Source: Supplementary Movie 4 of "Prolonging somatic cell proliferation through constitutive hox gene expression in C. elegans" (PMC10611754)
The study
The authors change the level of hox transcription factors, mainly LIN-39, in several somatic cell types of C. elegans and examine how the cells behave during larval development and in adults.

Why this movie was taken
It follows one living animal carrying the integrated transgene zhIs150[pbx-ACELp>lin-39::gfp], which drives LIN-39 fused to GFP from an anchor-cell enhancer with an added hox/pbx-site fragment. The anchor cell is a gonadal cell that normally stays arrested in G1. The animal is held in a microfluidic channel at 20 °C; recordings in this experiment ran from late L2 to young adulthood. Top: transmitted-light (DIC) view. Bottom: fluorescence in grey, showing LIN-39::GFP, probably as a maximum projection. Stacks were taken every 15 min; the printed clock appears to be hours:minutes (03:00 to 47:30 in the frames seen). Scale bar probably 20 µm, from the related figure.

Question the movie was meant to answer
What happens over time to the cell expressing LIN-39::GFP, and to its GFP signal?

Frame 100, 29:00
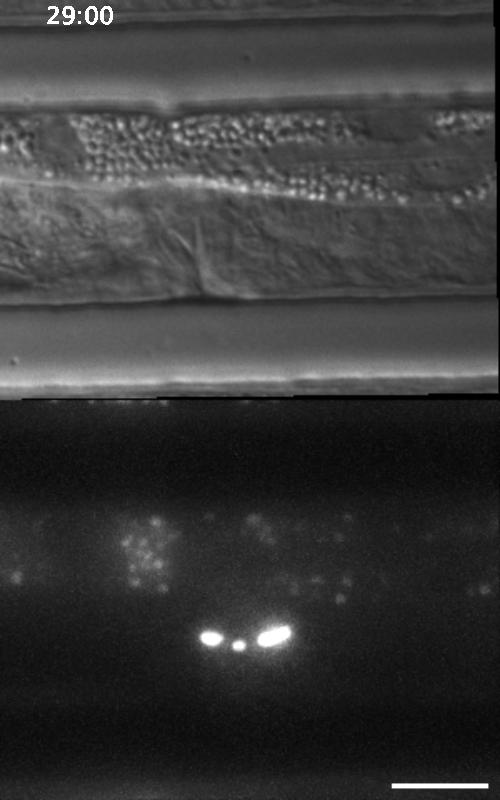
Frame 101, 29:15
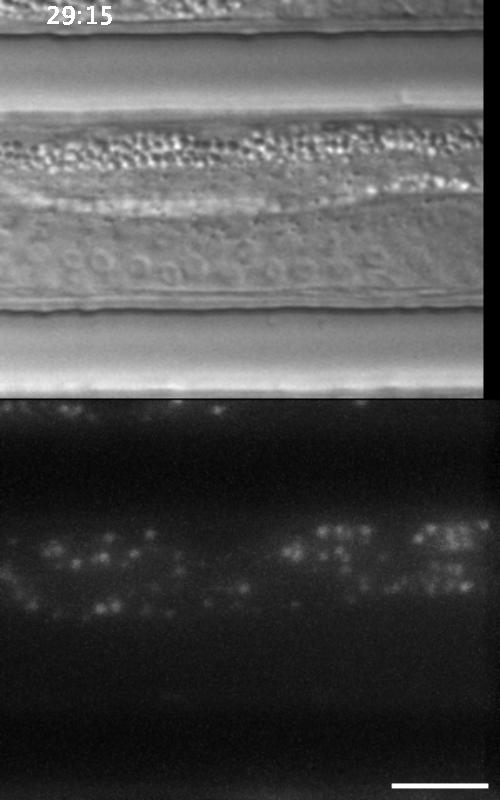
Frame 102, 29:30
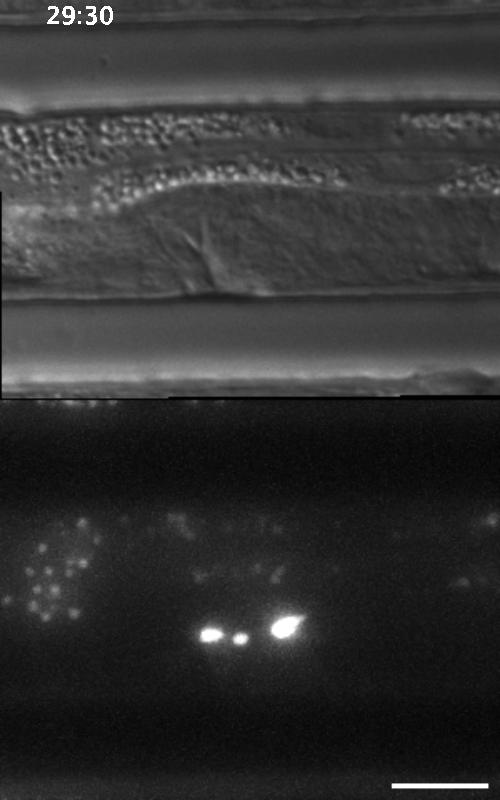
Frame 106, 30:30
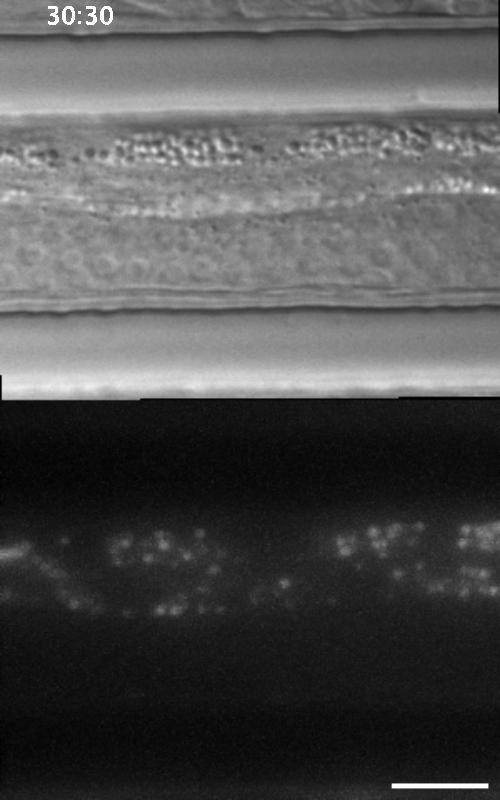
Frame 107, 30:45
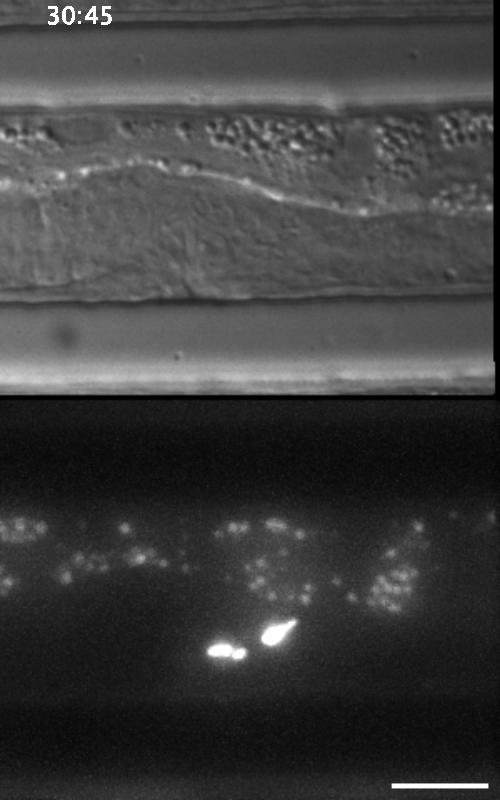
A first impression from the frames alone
A roughly 3 µm LIN-39-positive body forms at the late event and holds its signal for about 19 h. Seen: it buds from the larger mass at 28:30, is separate by 29:00, and ends up beside the other vulval-side body. It is detectable to 47:30 and fades more slowly than its neighbour, becoming the brighter of the two from about 45:00. Inference: a body that retains a nuclear protein that long probably has a working envelope, so it may be a durable micronucleus or a small true nucleus from unequal segregation. In other systems micronuclei often have fragile envelopes, so long retention in a post-arrest cell would be notable.

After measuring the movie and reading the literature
Small nucleus persists after an uneven late division
In one worm whose normally non-dividing anchor cell was made to divide, a late, disorderly division left one unusually small glowing body that stayed visible for 19 hours; the authors already mark it as an anchor-cell nucleus.

The deciding tests come first: whether the small body holds DNA, has an envelope, or shares a cell with its neighbours cannot be tested in this movie. What follows is one body, from one event, in one animal.

The anchor cell normally never divides. With LIN-39::GFP it does. The first division, near 10 h, is orderly: a one-frame haze, then two near-equal nuclei of 8-10 um2. The late event is not. At 28:00 both nuclei are replaced by one spindle-shaped haze of similar total signal, while gut granules remain sharp. I infer envelope breakdown in one shared cell or two touching cells. The label then collects into a left nucleus, a small body, and a long right mass that resolves into more than one peak.

The small body is real. It is a lobe at 28:30, separate at 29:00 and visible to the last frame at 47:30, 19 h in all; nothing is there before the event. Its diameter is steady at 2.5-2.7 um and its area about 60% of a first-division daughter's. It fades, but more slowly than its left neighbour overall: half-lives 13.8 against 8.0 h, and it is brighter in 10 of 12 measured frames from 44:00 to 46:45. Against special retention, the difference is absent in the first two thirds and arises only in the last, when the neighbour is dim and stretched.

'Budding' is doubtful. The body lies about 6 um from the left nucleus from its first frame and stays within 4-7.5 um while the right mass leaves; overlap in projection would look the same.

The authors picture it: Supplementary Fig. S5D marks it as an AC nucleus, one of four at 29:30. The passages I retrieved do not discuss its size or fading.

A small daughter nucleus, perhaps DNA-poor, is my choice (65%); a true micronucleus is at 20%. Movie 6 shows one similar haze and unequal lobes in an aff-1 animal, but with small lobes already present; Movie 5 has no counterpart. So the exact finding repeats in 0 of 2 movies.

Long persistence is not surprising even for micronuclei: most persist in HeLa and about half are intact at 24 h in RPE-1. Fly neurons forced to divide also do so abnormally. This is a modest new case of a known kind; the disorderly late mitosis is more interesting than the body's durability.

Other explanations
1. Durable micronucleus (about 20%). For: appears straight after a mitosis-like event, small, between two larger nuclei, touching R at first. Against: 2.6 um is large beside a 3.3-um daughter nucleus; no DNA or envelope evidence. A syncytium could place it far from its parent nucleus, so distance does not exclude it. 
2. Neighbouring uterine or vulval nucleus that took up or switched on the label (about 7%). For: other nuclei carry faint label in this movie, and fusion into the utse is expected in L4. Against: S is bright as soon as it is seen, and no body is there in frames 93 and 95. 
3. Fragment of a dying cell (about 5%). Against: steady size for 18-19 h. 
4. Protein aggregate without DNA or envelope (about 3%): not excluded. 
5. Focus, motion or splice artefact (below 1%): S is followed through about 70 frames; only frames 101 and 106 are foreign.

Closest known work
Nearest: PMC10611754 (source; opened). Same body in the same animal, marked as an AC nucleus at two time points. Left as new: only its small size, 19-h trace and late relative brightening, in 1 animal.
PMC7502055 (opened): most micronuclei in HeLa-H2B-GFP cells persist, imaging up to 96 h. Same persistence; differs in having a DNA label, and it does not show retention of a nuclear protein.
PMC8605325 (opened): 52.1% of RPE-1 micronuclei intact 24 h after release from arrest; stability depends on chromosome length and gene density. Same question of retention; cultured human cells with integrity markers.
PMC3510051 (opened): fly R8 neurons made to re-enter mitosis become binucleate with abnormal spindles. Same kind of faulty mitosis in a normally arrested cell; no small body followed.
PMC7117773 (opened): anchor-cell proliferation after egl-43 loss; my search words hit only the reference list. PMC10691804 (opened): AC/VU fate; nothing on small nuclei in the passages returned. Seen in search only: PMC8080619, PMC9968706.

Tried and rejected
Loose automatic tracking jumped to other objects after about frame 130 and is discarded. Anchored tracking failed in frames 166, 170-172 and 174; 166, 170 and 171 were re-measured and 172 and 174 checked by eye, so half-lives from a check are replaced. An earlier idea that flattening of L explains the whole late crossover is withdrawn: L's integral falls too and the S/L trend excludes zero overall, though only the last third is significant on its own. Using label as DNA content: rejected, it is protein and saturated early. Vulval nuclei as size reference: rejected, peaks merge with AC glare. Splice or focus as source of S: rejected. Searches for C. elegans postembryonic micronuclei gave no direct match; a limited search.

